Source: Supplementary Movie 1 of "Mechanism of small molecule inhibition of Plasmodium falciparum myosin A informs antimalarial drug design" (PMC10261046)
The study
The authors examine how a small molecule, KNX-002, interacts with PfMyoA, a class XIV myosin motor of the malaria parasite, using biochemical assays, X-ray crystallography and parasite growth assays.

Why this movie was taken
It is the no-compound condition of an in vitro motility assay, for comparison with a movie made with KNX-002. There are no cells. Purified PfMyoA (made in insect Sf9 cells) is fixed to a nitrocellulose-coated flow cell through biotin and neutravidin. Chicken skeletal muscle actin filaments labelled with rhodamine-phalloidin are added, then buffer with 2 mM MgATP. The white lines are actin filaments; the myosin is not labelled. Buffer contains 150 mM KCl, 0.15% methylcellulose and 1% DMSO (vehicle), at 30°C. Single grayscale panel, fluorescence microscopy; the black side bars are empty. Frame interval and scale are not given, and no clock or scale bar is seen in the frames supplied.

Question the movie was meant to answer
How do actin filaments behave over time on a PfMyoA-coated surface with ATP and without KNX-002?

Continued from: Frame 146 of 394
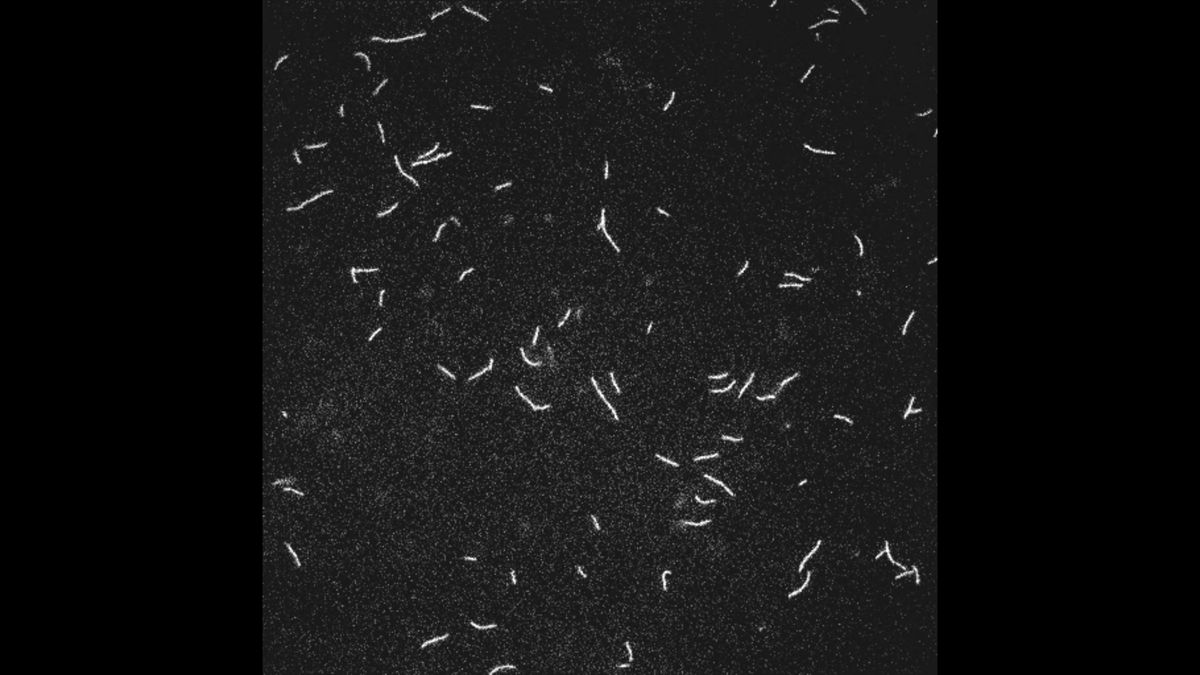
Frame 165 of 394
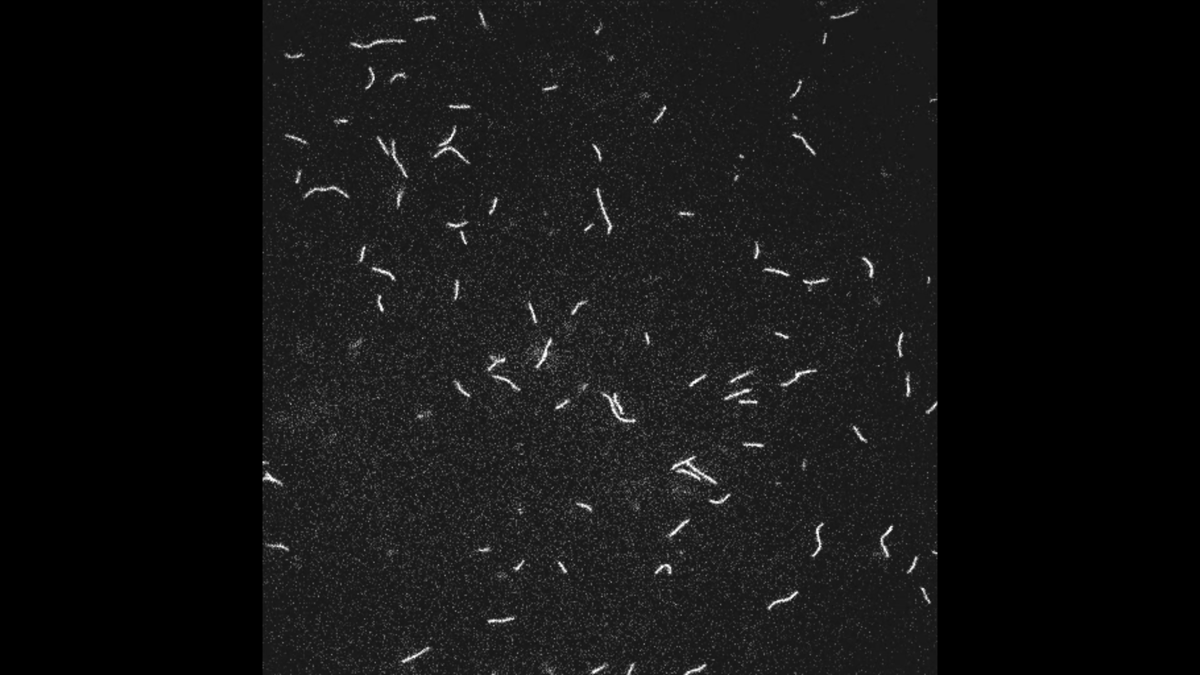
PfMyoA keeps the filaments gliding without an obvious slowdown, and several encounters help separate contact from breakage. Below and right of centre, three filaments converge. Two moving in opposite directions meet end to end, briefly look like one long filament, then slide past each other side by side, as expected for opposite polarities. Near the upper left, two others merge into one line and fork apart in the same way. Left of centre, the two filaments of the former knot, which had lined up as one bent filament, part in opposite directions, again contact rather than breakage.

The central long and short filaments still travel downward together. The long one's front swings sideways while the short one closes in alongside, so a shared polarity lets them keep company without being joined.

Just above and left, a U-shaped filament glides around its bend and straightens, though haze remains beside it, probably from a loosely held filament. The short hook below centre keeps its fixed end in place while the rest swings clockwise by about 95°, the reverse of its earlier sense, so motors are still working on a filament that cannot travel.

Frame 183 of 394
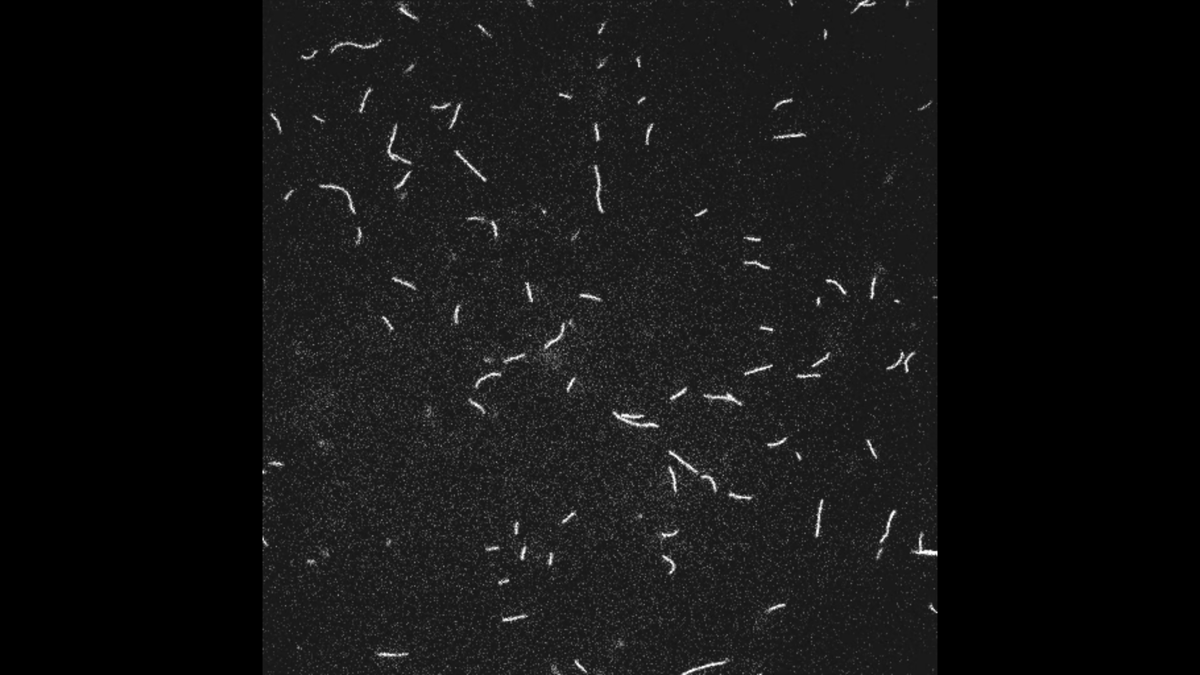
PfMyoA keeps actin gliding without an obvious slowdown, and the three-filament cluster below and right of centre now sorts itself out. Its long filament backs up and to the left while the short one beside it runs the opposite way, curving as it leaves; the third bends around and slides down. All three end up separated, so sliding contact, probably between filaments driven according to their own polarities, left no lasting bond. A Y near the upper left parts similarly, into a straight filament heading down and a shorter one heading up.

The central long and short filaments instead turn together from downward toward rightward travel, with the short one staying alongside. This strengthens the case that these two separate filaments share a polarity.

At lower right, two bent filaments move upward and straighten, probably as motors take up their slack. The short hook below centre swings on clockwise about its fixed end, while the filament with haze left of centre flexes repeatedly and advances only slightly, consistent with incomplete surface hold.

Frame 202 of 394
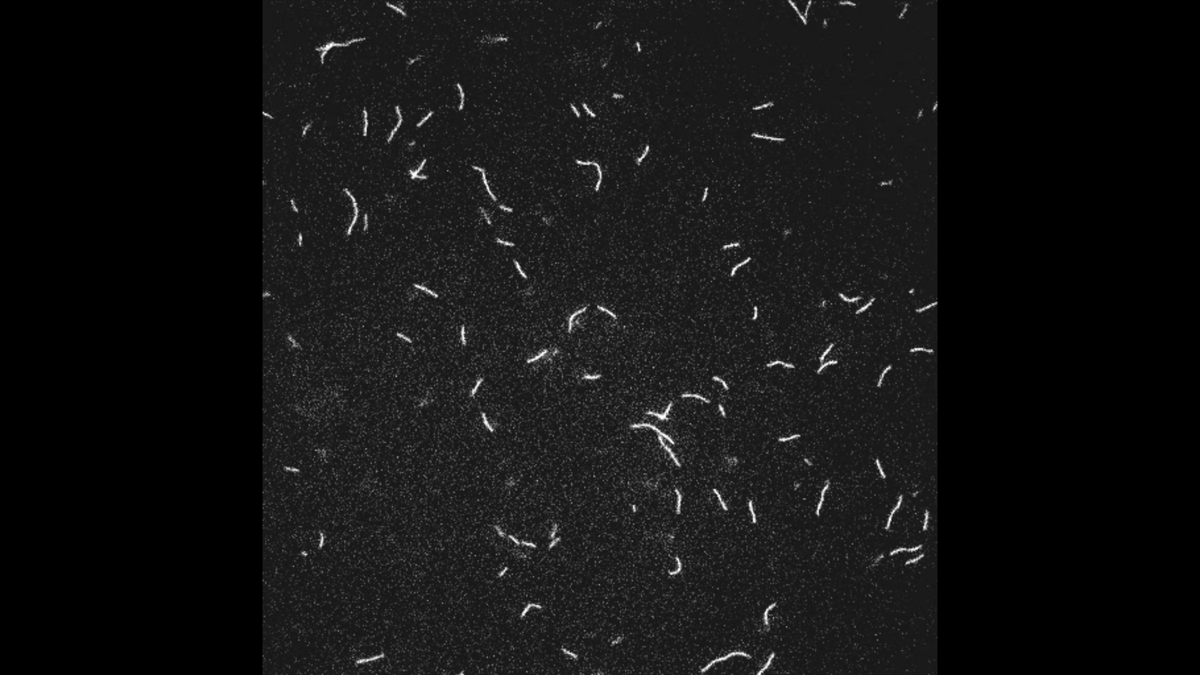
PfMyoA keeps the filaments gliding with no obvious slowdown, and the central pair now meets oncoming traffic. Both pieces continue rightward, but a gap opens between them, so they share a direction without being bound. The long one's front bends down and begins to overlap the filament that was backing up and left, while the short one meets another coming down toward it, forming a V. These are probably opposed-polarity encounters; whether they pass is not yet visible.

Above centre, two filaments moving upward diverge: the short leader continues up, while the long one's front turns sharply left and its rear follows. No neighbour is seen at the bend, so its free tip probably fluctuated sideways before new heads caught it.

At upper left, the angled cluster separates as its upright filament slides away, leaving two others crossing. The short hook below centre again flexes in place, consistent with pinning, while the filament just above it fades to haze, probably detaching.

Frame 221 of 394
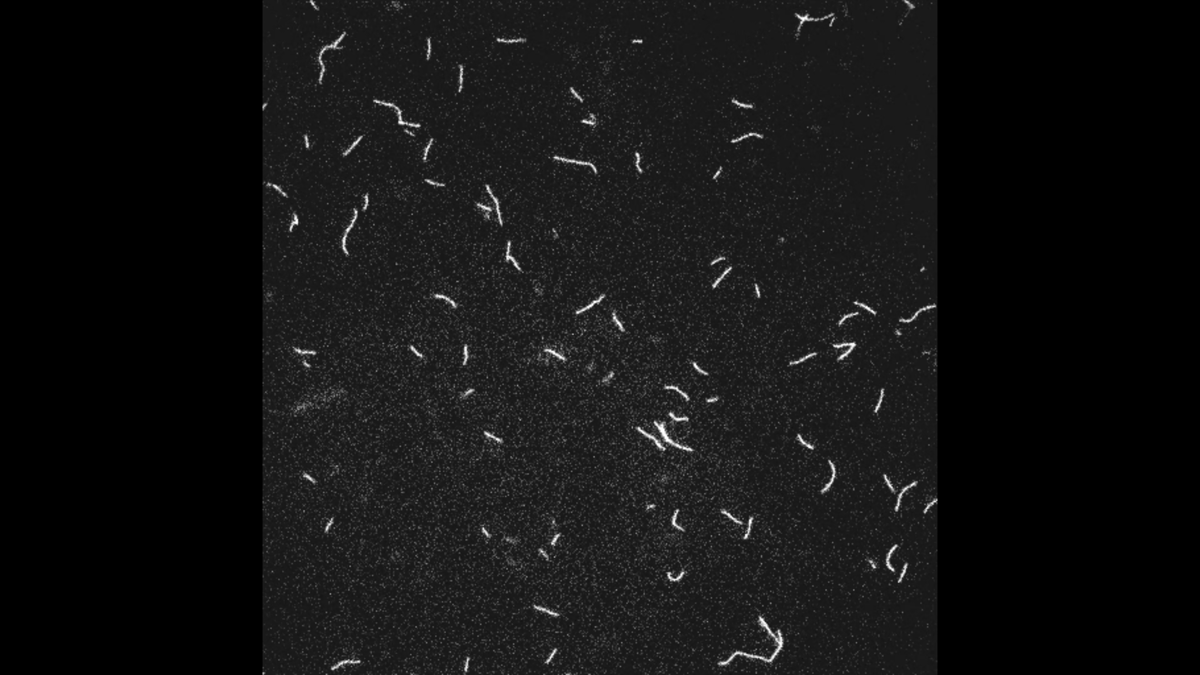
PfMyoA keeps the filaments gliding at a similar pace, and the oncoming traffic around the central pair now passes through. The V opens into a crossing: the short filament continues rightward and clears, while the filament coming down against it slides on into the tangle. The long one bends down beside the filament backing up and left, and the two begin to part. Motors along each filament evidently pull it through contacts without a lasting bond, although overlap still hides some ends.

Above centre, the long filament that swung left draws most of its rear around the bend and nearly straightens, supporting capture of its free tip by new heads. At right, two filaments briefly form a hairpin and a gap then opens, but both glide downward, so this contact need not involve opposed polarities. Near the bottom, three filaments meet into one jagged line, probably by contact given these earlier partings.

The short hook below centre swings clockwise by about 70° about its fixed end, as expected if it is pinned there. At left, a broad haze becomes streak-shaped without sharpening, perhaps a filament fluctuating above the motors.

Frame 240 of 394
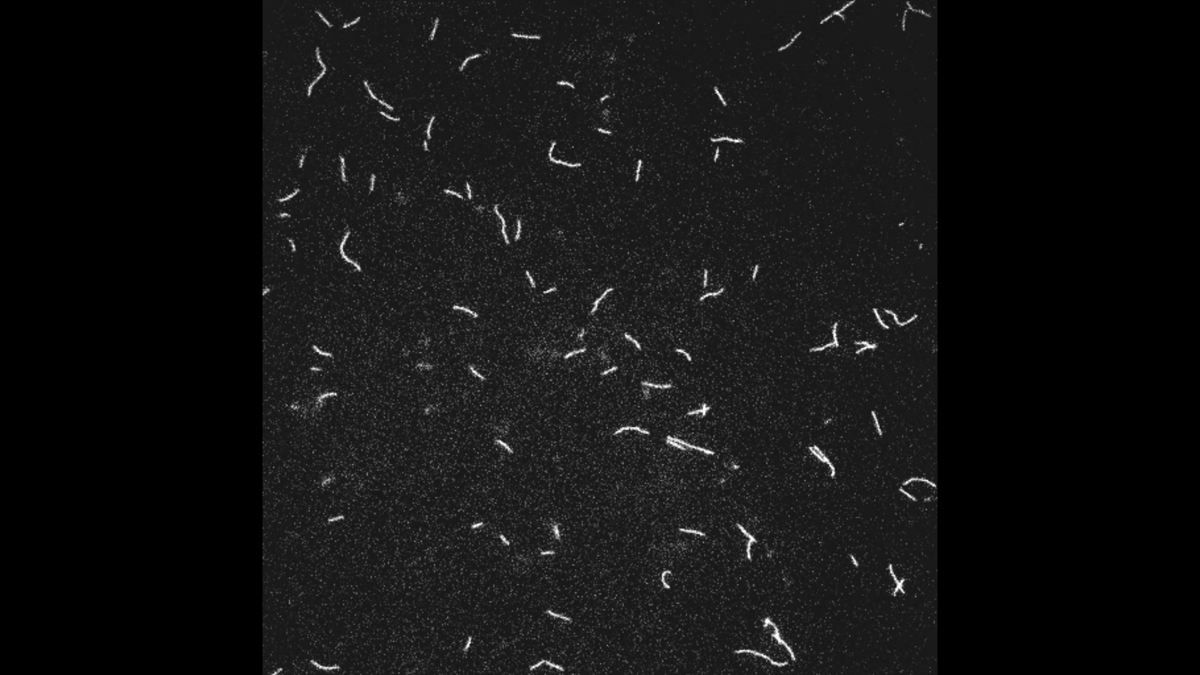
PfMyoA keeps the filaments gliding at a similar pace, and the central tangle clears as expected for sliding contacts. The filament that was backing left pulls free and arches, while the long one runs down to the right with a shorter filament alongside. At right, two filaments approach from opposite directions and lie side by side, another probable opposed-polarity pass. The jagged chain near the bottom rearranges into overlapping strands but has not parted, so its contacts remain unresolved.

Above centre, the long filament that swung left now turns sharply upward, again with no neighbour at the bend, and its rear starts to follow. A second unprompted turn supports a wandering free tip setting the course once new heads catch it. The L-shaped filament below centre draws in its rear and straightens.

The short hook turns about its fixed end by nearly 90° clockwise, so the pin holds while the motors keep pushing. At left, a sharp filament emerges from the streaky haze, probably recaptured by motors, while two short filaments elsewhere on that side blur, suggesting detachment.

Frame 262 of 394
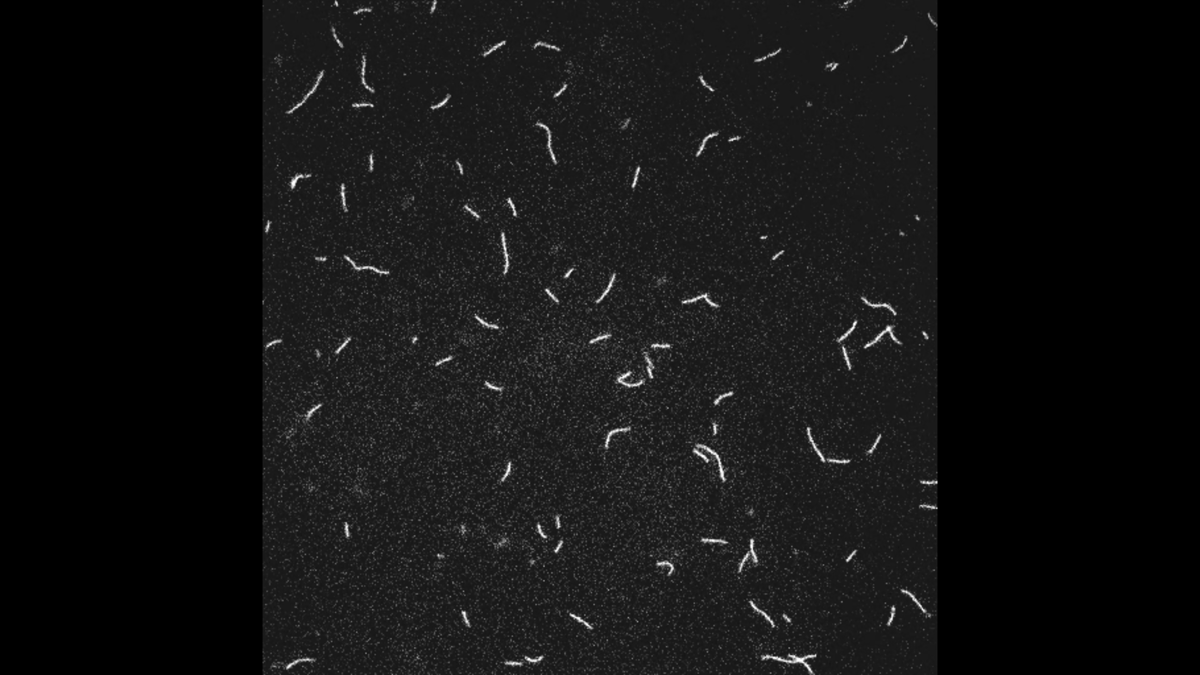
PfMyoA keeps the filaments gliding at a similar pace, and several unresolved contacts now come apart. The two that lay side by side at right slide in opposite directions until they touch only end to end, one moving up and left while the other turns rightward, which fits an opposed-polarity pass. The jagged chain near the bottom also breaks up: one filament pulls away upward, while the lower ones still cross. By contrast, the long central filament and its shorter neighbour advance together at about the same rate as the long one's front bends down, so they probably share a polarity.

Above centre, the long wandering filament draws its rear around to follow upward, then its front swings left again with no neighbour at the bend, probably another fluctuating tip caught by new heads.

The short hook's free end swings on clockwise by about 120° while its other end stays at the same spot. A filament gliding around a tight curve would move both ends, so this is swivelling about a pinned end.

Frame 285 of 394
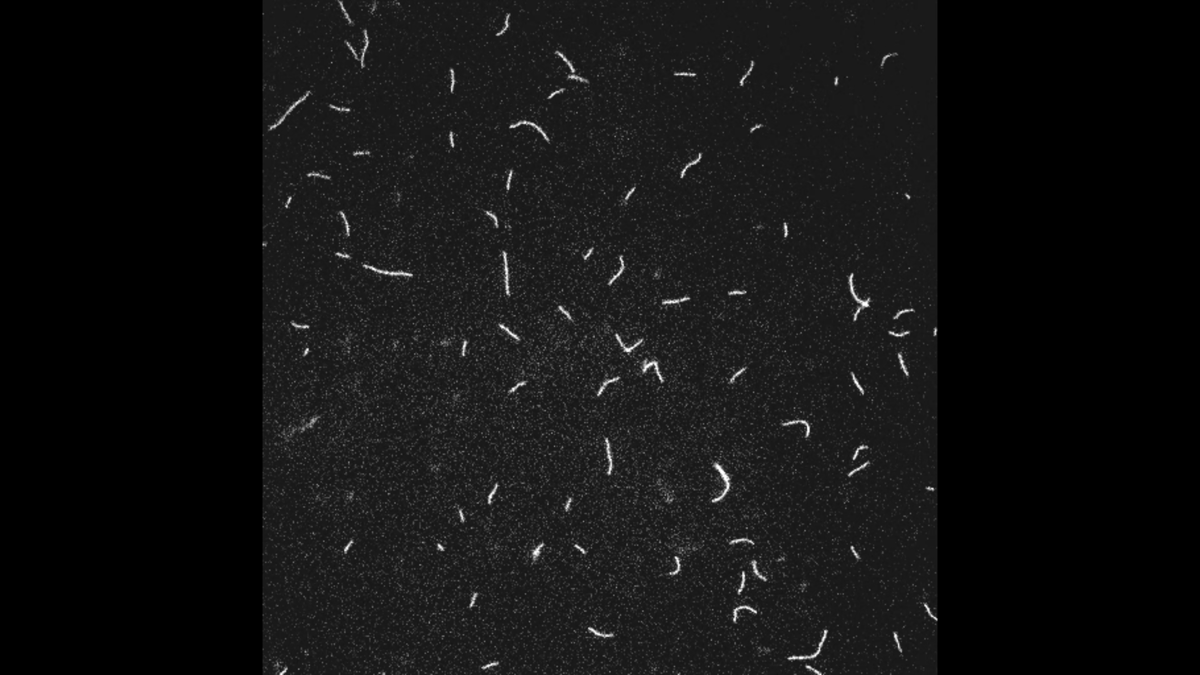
PfMyoA keeps the filaments gliding at a similar pace, and the central pair now shows what shared polarity allows. The shorter filament draws into the long one's path until they overlap in one brighter crescent, moving together as its front curls left. Methylcellulose crowding may favour this close packing. At right, by contrast, two filaments cross and slide past each other, and the bottom chain's last crossing parts.

Above centre, the wandering filament draws its rear around its latest left turn, so motors have again made a bend into a path.

Motor hold can lapse and recover within this interval: in the central tangle one filament collapses into haze, and a sharp, bent filament soon reappears there. Nearby a short one fades and does not return, while the filament recaptured at left blurs again.

The short hook keeps turning clockwise about its fixed end and makes no headway, as expected for motors pushing against a pinned front.

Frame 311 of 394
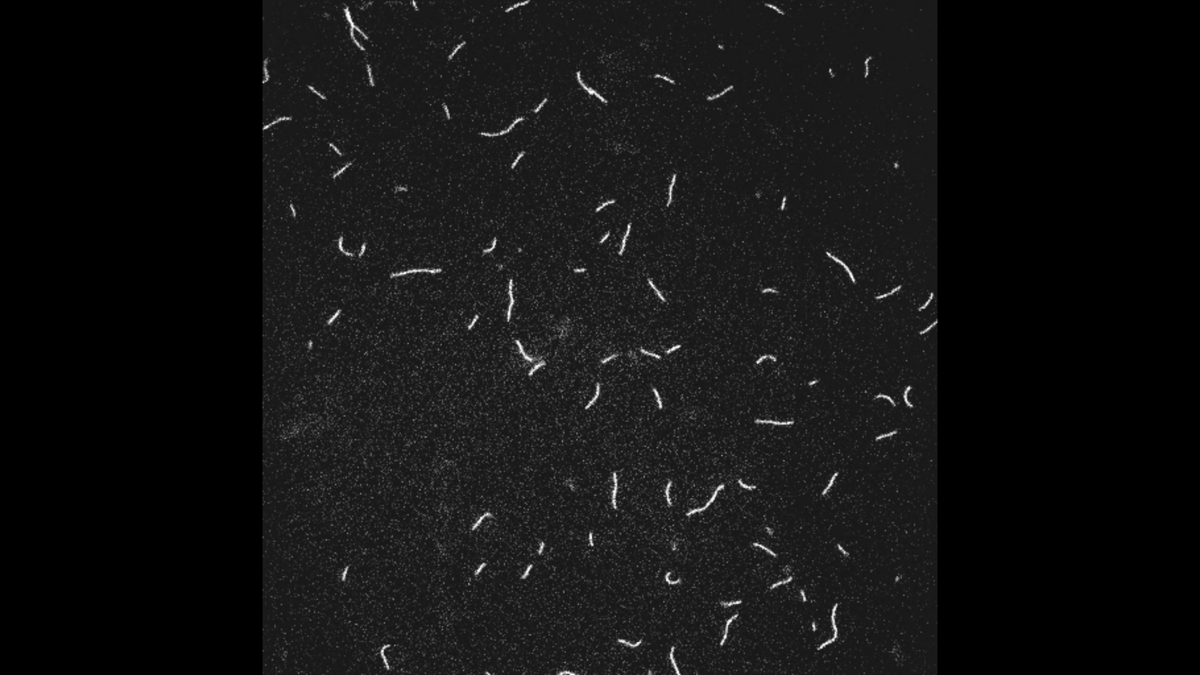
PfMyoA keeps the filaments gliding, and the bright central crescent shows that close packing is not bonding. The shorter filament leaves at the bend and heads slowly rightward while the long one slides away down to the left, opening a gap. Shared polarity can still explain this if the short one's front strayed at the curve and new heads caught it; travelling together does not commit two filaments to one path.

In the central tangle, the V becomes a crossing, then an arch joined end to end, then two filaments moving apart, again probably an opposed-polarity pass. The forked pair at right also parts.

The haze beside the upright filament below centre stays diffuse, then sharpens into a short filament, consistent with delayed recapture by motors. The streaky haze at left instead spreads and fades. The short hook swings another 115° or so clockwise and curls into a nearly closed loop. Its pinned end stays put, so motors pushing the rest against it probably tighten the curl.

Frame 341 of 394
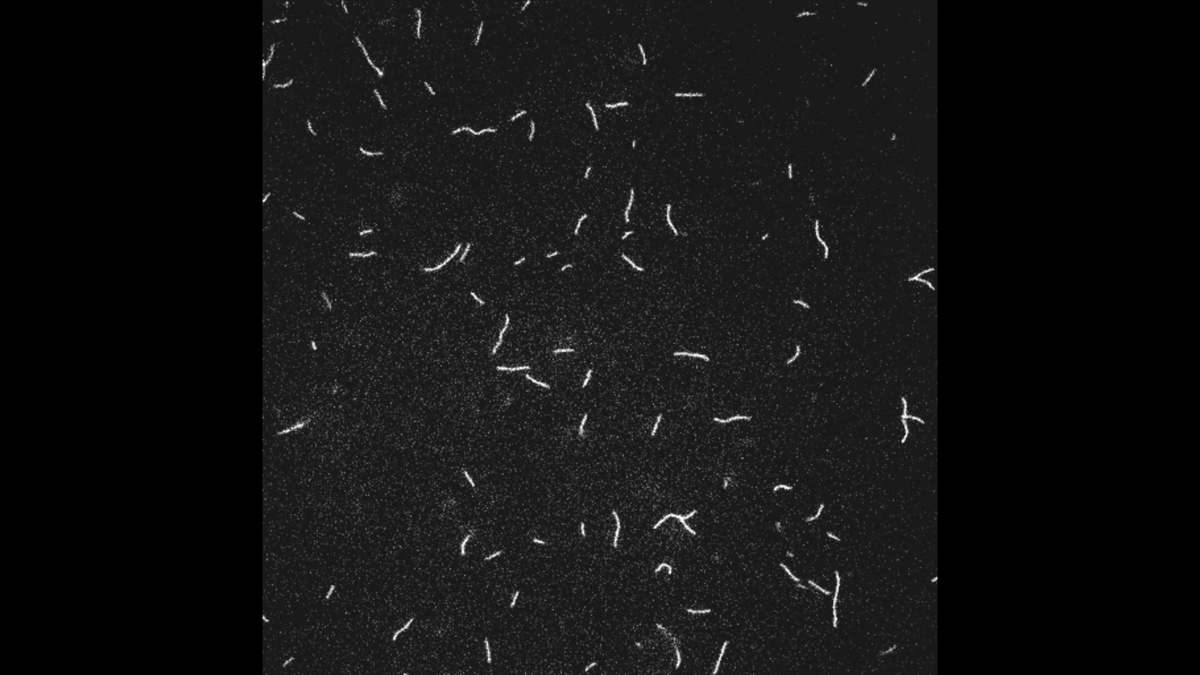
PfMyoA keeps the filaments gliding without obvious slowdown, and hazes again become moving filaments. In the central tangle, haze beside the V sharpens into a filament that briefly lines up with another while an upright one slides down across them; all three then separate, so the apparent long line was contact. The streaky haze at left, which I said was fading, instead sharpens into a filament, probably recaptured by motors. Near the bottom, one filament's front bends and blurs, suggesting partial loss of hold.

Right of centre, two filaments travel rightward in tandem until the rear one closes the gap and they look continuous. They probably share a polarity; whether they have joined is unresolved. Below the centre, a long filament heading left and a short one heading down cross without stopping, and three at far right converge into a star that begins to open.

The short hook loosens and swings on clockwise by nearly 150° about its fixed end, so the pin holds even as the free part changes shape.

